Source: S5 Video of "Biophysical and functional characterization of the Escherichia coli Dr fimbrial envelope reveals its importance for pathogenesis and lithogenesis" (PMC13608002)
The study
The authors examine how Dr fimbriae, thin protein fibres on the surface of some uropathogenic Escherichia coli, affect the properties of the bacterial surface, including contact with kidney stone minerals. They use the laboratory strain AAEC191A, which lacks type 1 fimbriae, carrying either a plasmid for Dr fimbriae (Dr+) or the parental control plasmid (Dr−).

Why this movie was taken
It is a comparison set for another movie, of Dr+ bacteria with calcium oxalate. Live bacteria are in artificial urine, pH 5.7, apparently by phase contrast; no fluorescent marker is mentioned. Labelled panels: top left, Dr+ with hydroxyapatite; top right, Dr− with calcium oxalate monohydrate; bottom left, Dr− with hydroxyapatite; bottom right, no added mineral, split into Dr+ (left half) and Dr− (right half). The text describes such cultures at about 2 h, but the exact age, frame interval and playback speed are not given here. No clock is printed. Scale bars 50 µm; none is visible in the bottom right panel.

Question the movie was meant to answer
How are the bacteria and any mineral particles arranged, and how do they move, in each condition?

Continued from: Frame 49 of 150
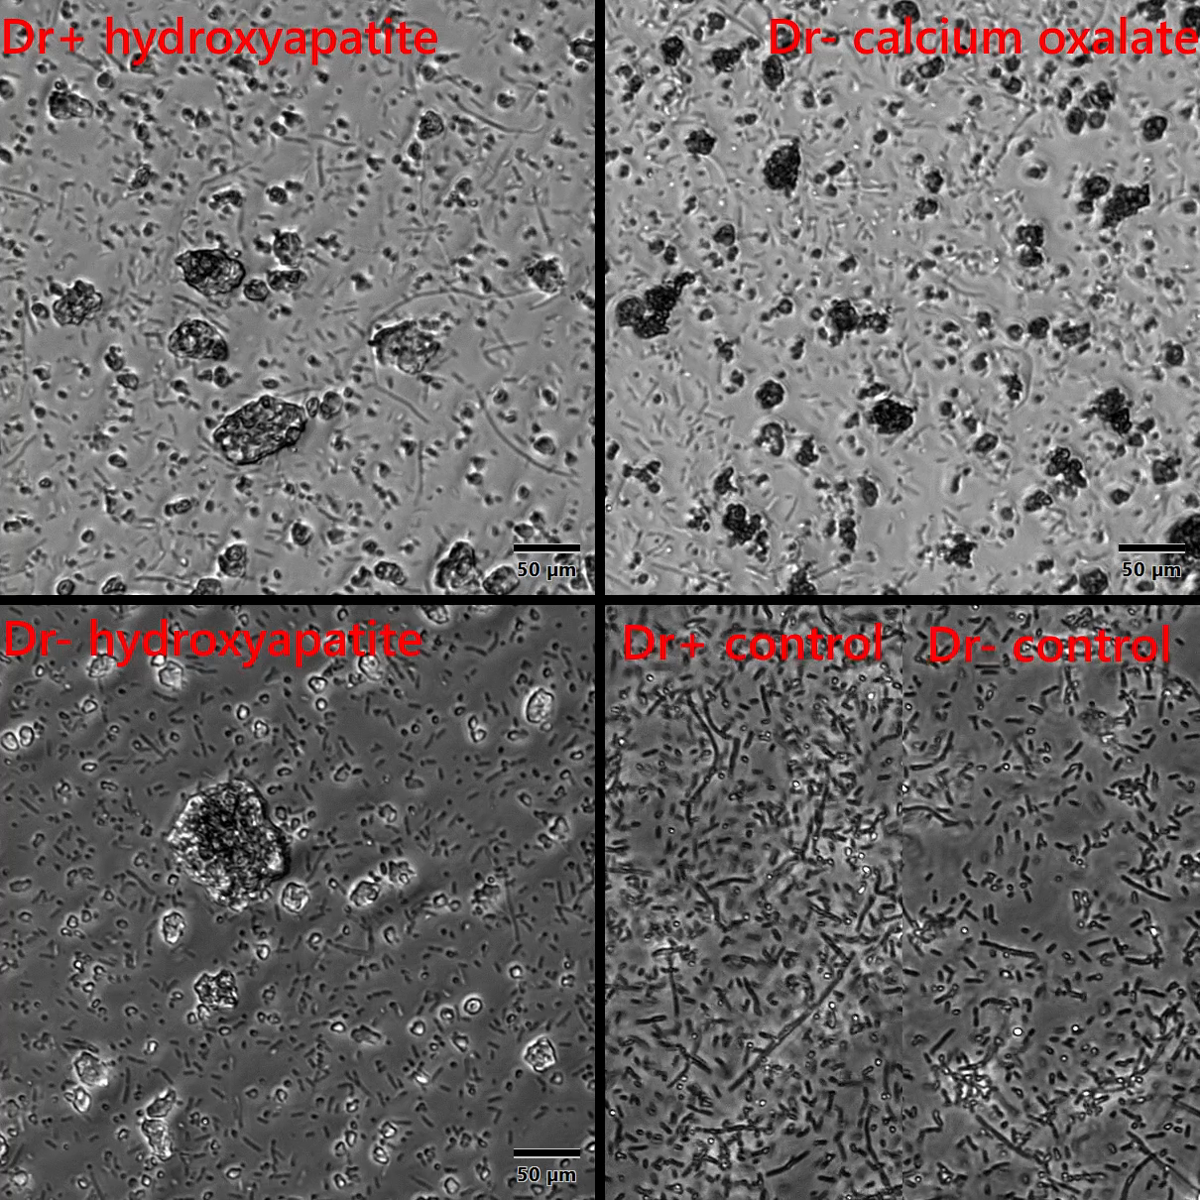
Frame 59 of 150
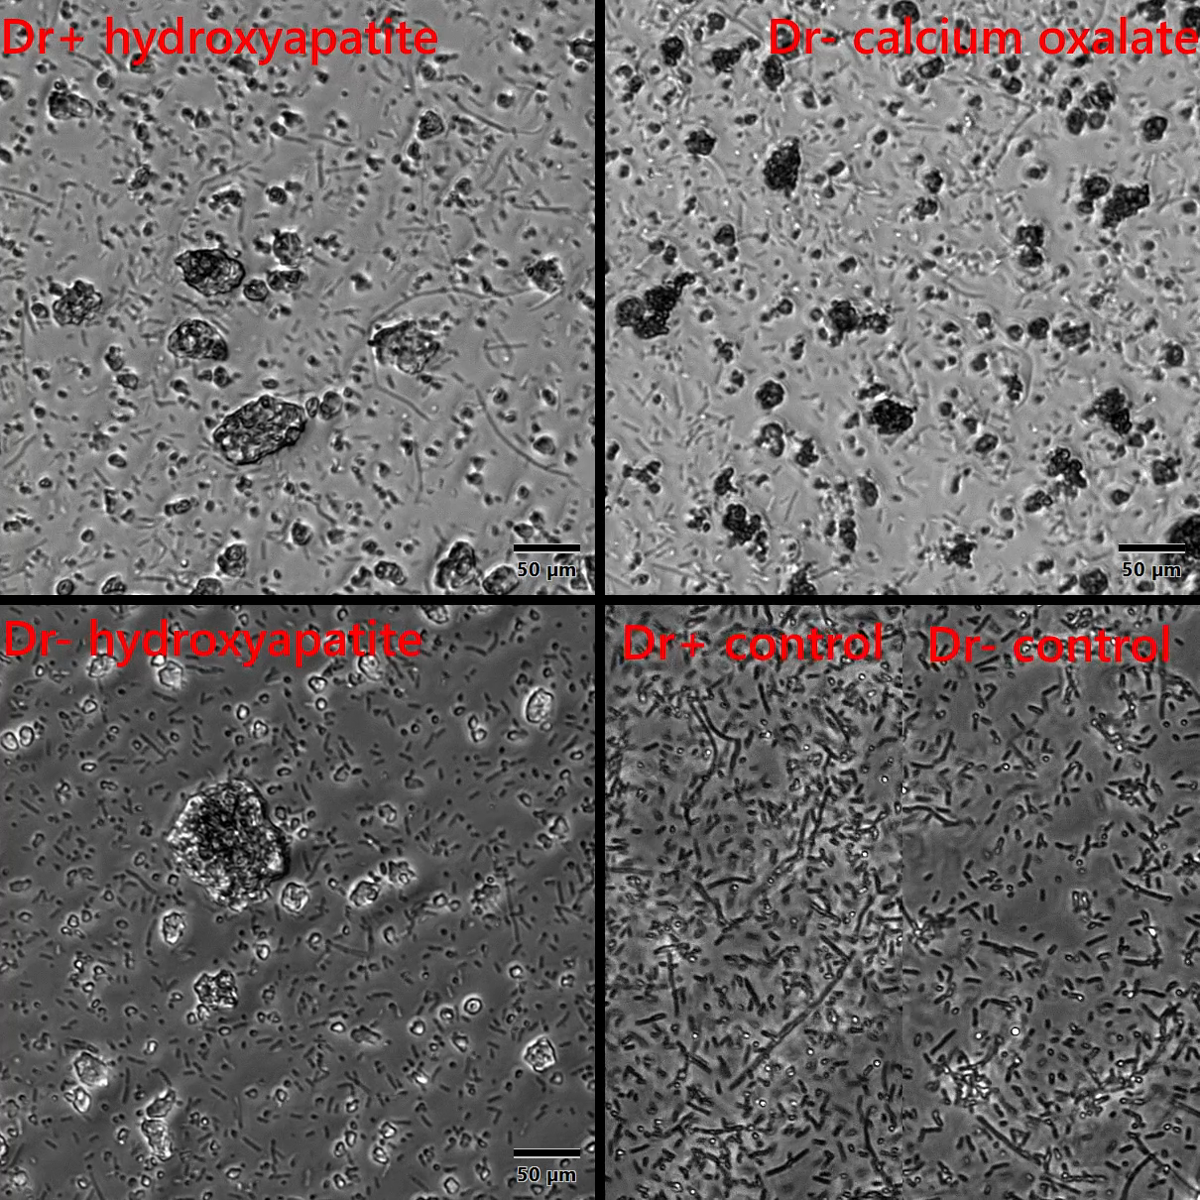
Without mineral, the Dr− cells show how lasting their loose groups are. The upper group sharpens over this interval from a blurred patch into distinguishable rods lying against one another at the same site, most simply by turning or settling into focus. It had therefore not dispersed when it looked faint. The lower group and the small knots of short rods in the open area between the two also keep their arrangement, as they have since the start. Whether these cells stick to each other or simply rest on the glass side by side cannot be told, but compact groups do not require Dr fimbriae.

In the Dr+ control, the two threads that had come together now open again at their lower ends, so that contact was loose or only an overlap. The Y-shaped group and the long diagonal thread persist as short rods turn around them, so crowding alone is not drawing these cells into a denser network. Hydroxyapatite with either strain, and calcium oxalate with Dr− cells, keep their layout. No new bacterial coat forms, so any attachment remains too sparse to see here.

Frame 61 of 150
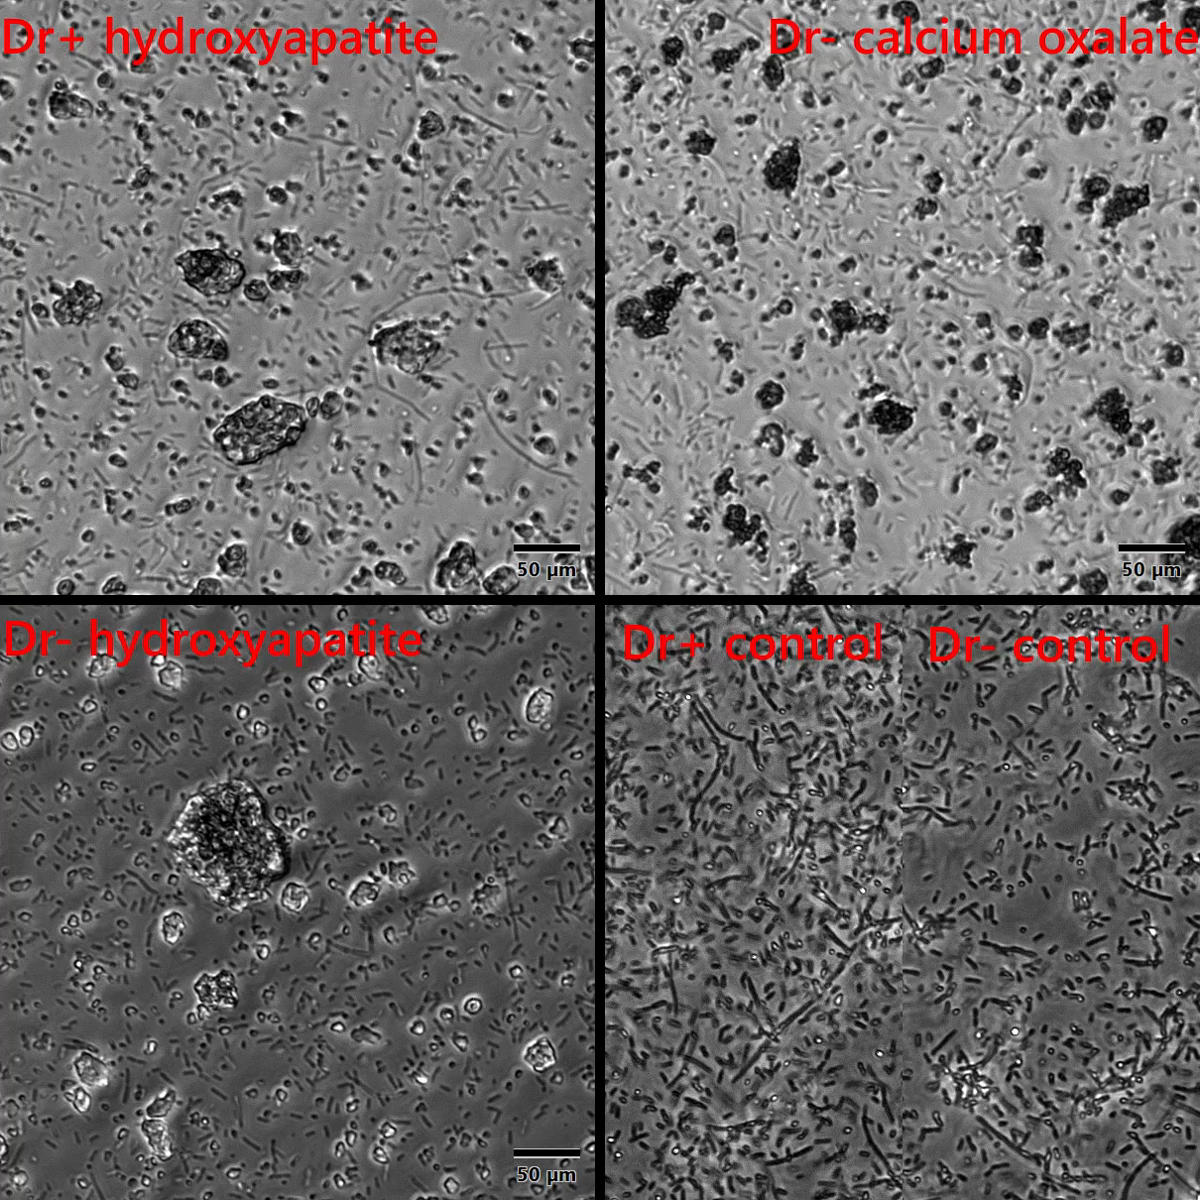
The Dr− cells without mineral carry on their small local jostling: the compact knot, the bright lower group and the longer rods stay put, and single rods turn only slightly.

The Dr+ control is different, as short rods across the whole culture take up new positions and angles in a single step. No trace of their previous arrangement remains, while the Dr− cells beside them and all three mineral samples change as usual. Brownian motion or swimming would not start everywhere at once and in one sample only, so the Dr+ recording almost certainly jumps here to another stretch of time, and the change says nothing about motility.

What the Dr+ cells keep across the break is more informative. The long diagonal thread holds its line, although cells now obscure parts of it, and thread-like cells remain at the Y-shaped site with altered branches: the shorter thread now lies against the main one at its upper end and curves away below. These long bodies are therefore slow or lightly held over a time in which the short rods have fully exchanged. Neither mineral gains visible bacteria.

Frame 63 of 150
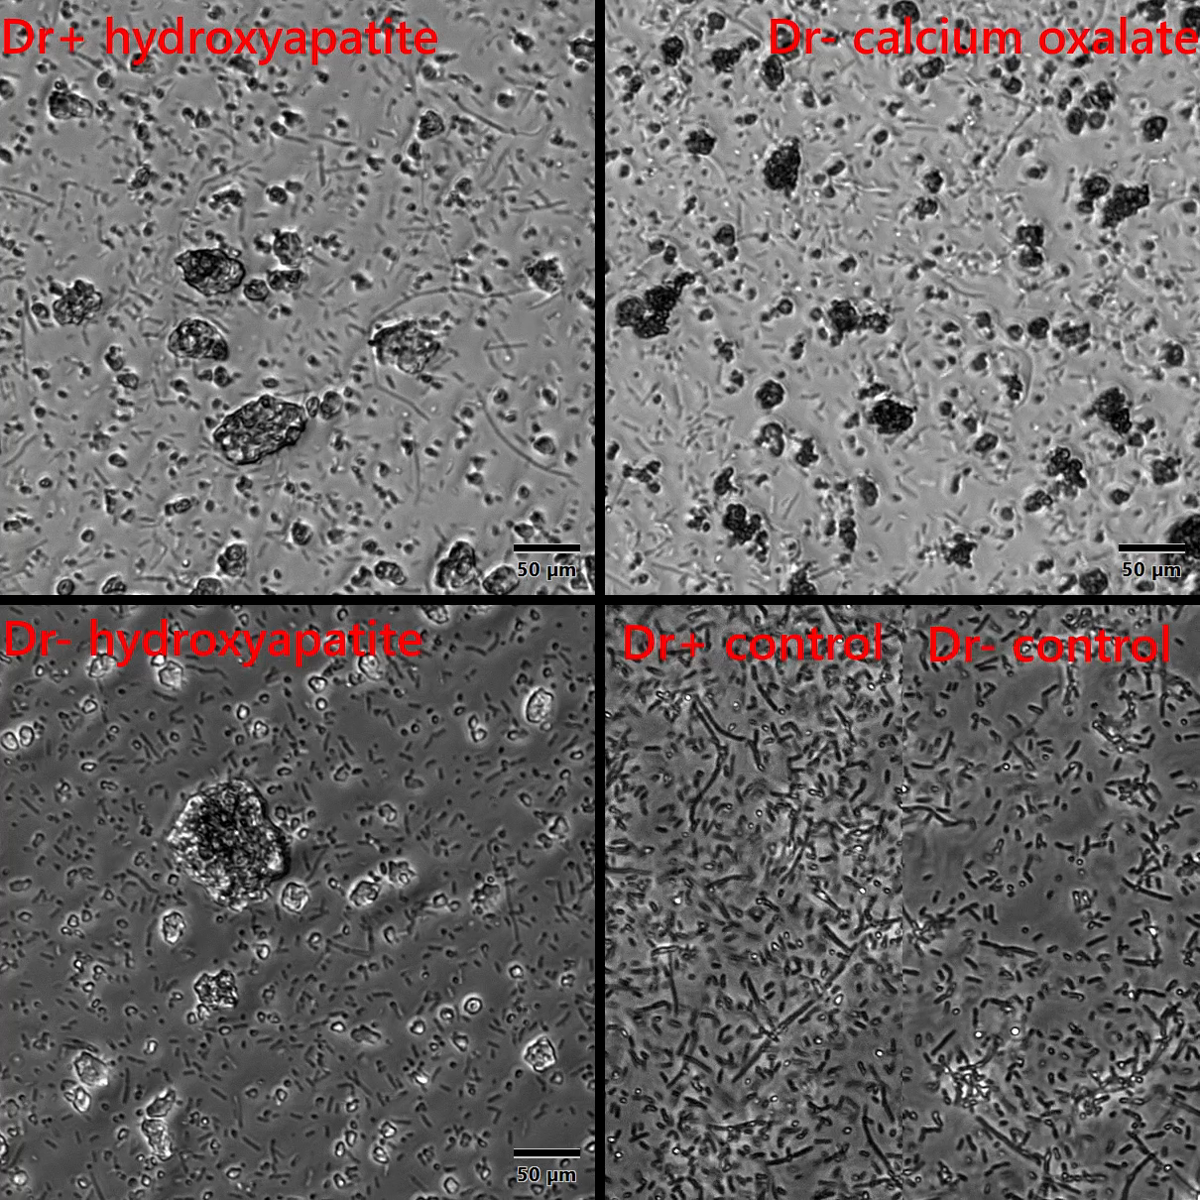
The mineral-free Dr+ cells keep nearly the same arrangement here, with short rods holding their neighbours and shifting by much less than a cell length. This is weaker evidence than it looks, because the last frame repeats the one before and only one fresh image is added. It does show that the jump was not the start of lasting agitation, since fast swimmers would have left their places even in a single step, which strengthens the reading of a break in the recording.

The thread-like cells at the Y-shaped site and the long diagonal thread hold their new appearance, as slow, high-drag bodies would over so short a time. In the Dr− control, the compact knot and the lower group remain together. Hydroxyapatite with either strain, and calcium oxalate with Dr− cells, show no visible change in bacterial cover, but this interval is far too short to test for slow attachment.

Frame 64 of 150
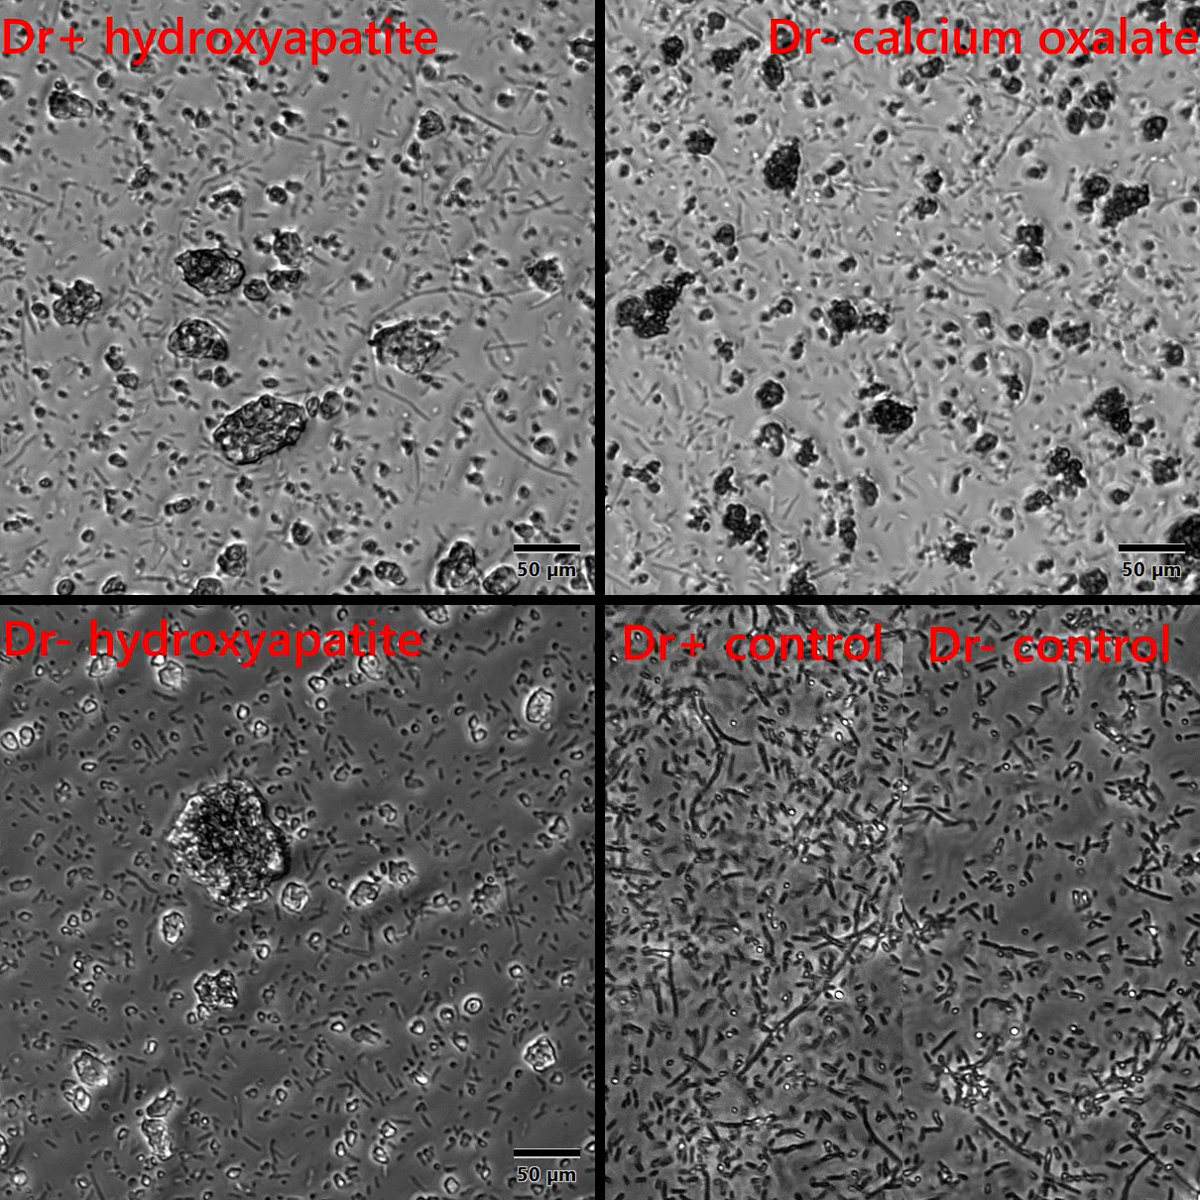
The Dr+ cells without mineral again change places all at once: in one step nearly every short rod has a new position or angle, while the Dr− cells beside them keep almost the same layout. The new arrangement resembles neither the one just before nor the one before the first jump, so the Dr+ recording has probably jumped again to a further stretch of time rather than returned to the earlier one. Synchronised swimming would not leave the neighbouring recording untouched or erase every earlier position in a single step. Dr+ rods should therefore not be followed across these breaks.

The thread-like cells still mark the same sites. At the Y-shaped site the main thread remains and the shorter one beside it still curves away, without the rod that had prolonged it, so that rod was a passing neighbour. The long diagonal thread keeps its line and is less obscured, meaning that some rods crossing it were probably passing neighbours rather than firmly attached. Neither mineral visibly gains bacteria in this single step.

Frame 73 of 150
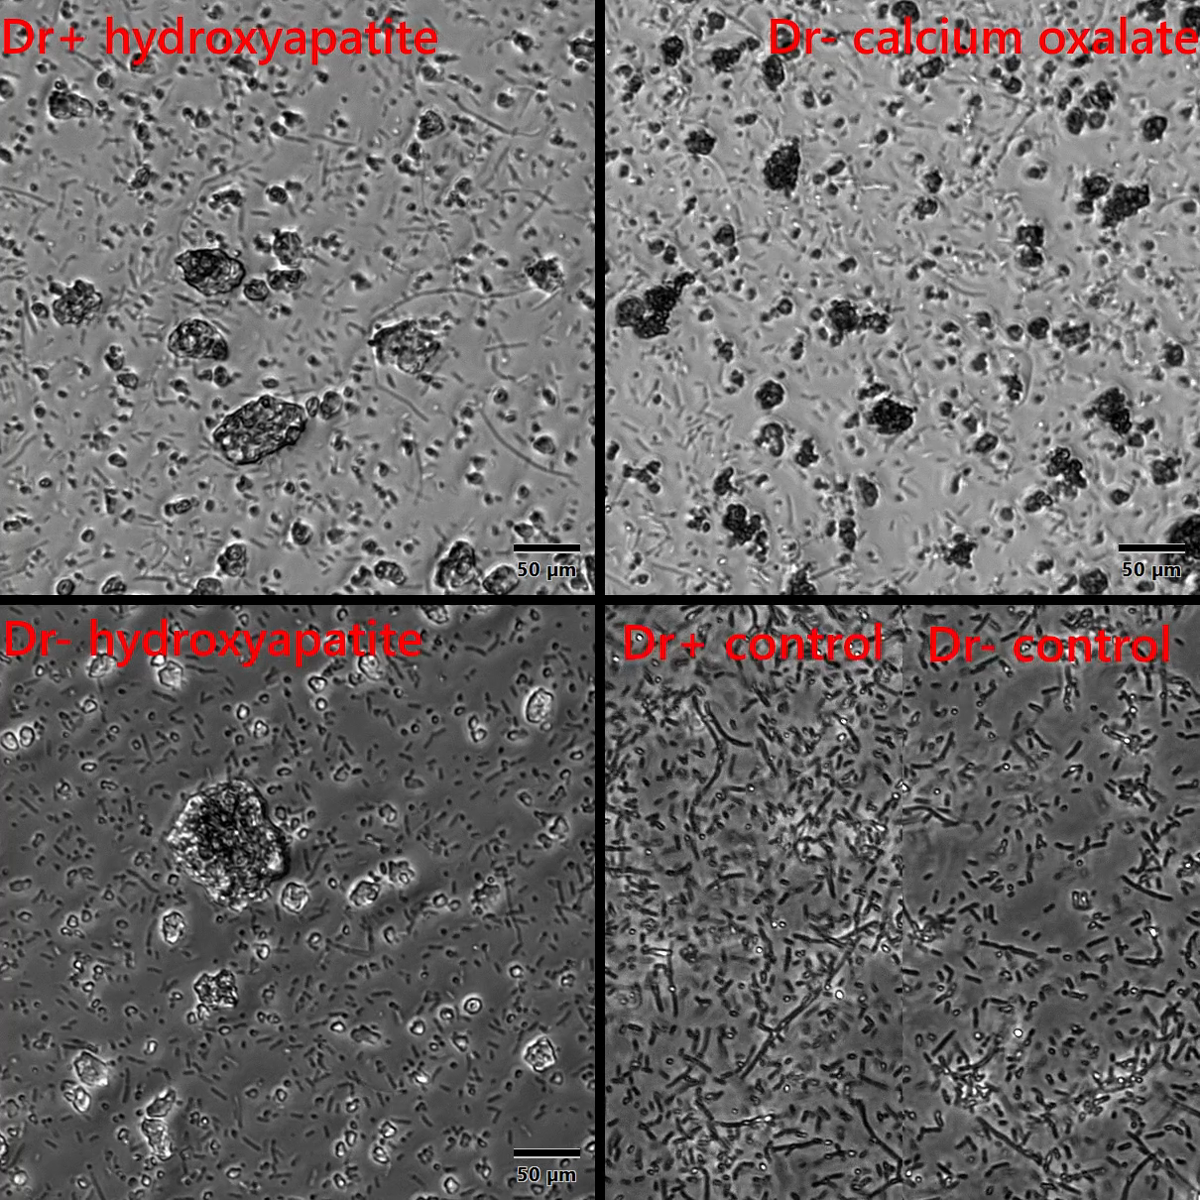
Without mineral, the Dr+ cells again reshuffle around a few slow structures. Near the boundary with the Dr− half, a crowded, grainy patch of short rods and elongated cells stays at its site while its members change angle, without clearly gaining cells, so loose crowding fits better than new binding. Similar groups persist in the Dr− control, including the compact knot and the lower cluster, so Dr fimbriae are not needed to explain it.

At the Y-shaped site the curved side arm keeps its length and bend beside the main thread, as a stiff, separate elongated cell would. The diagonal thread keeps its line while short rods change places beside it. Dr− rods also turn and shift, but fewer leave their places than among the Dr+ cells. Neither strain with hydroxyapatite, nor Dr− cells with calcium oxalate, visibly gains a bacterial coat.

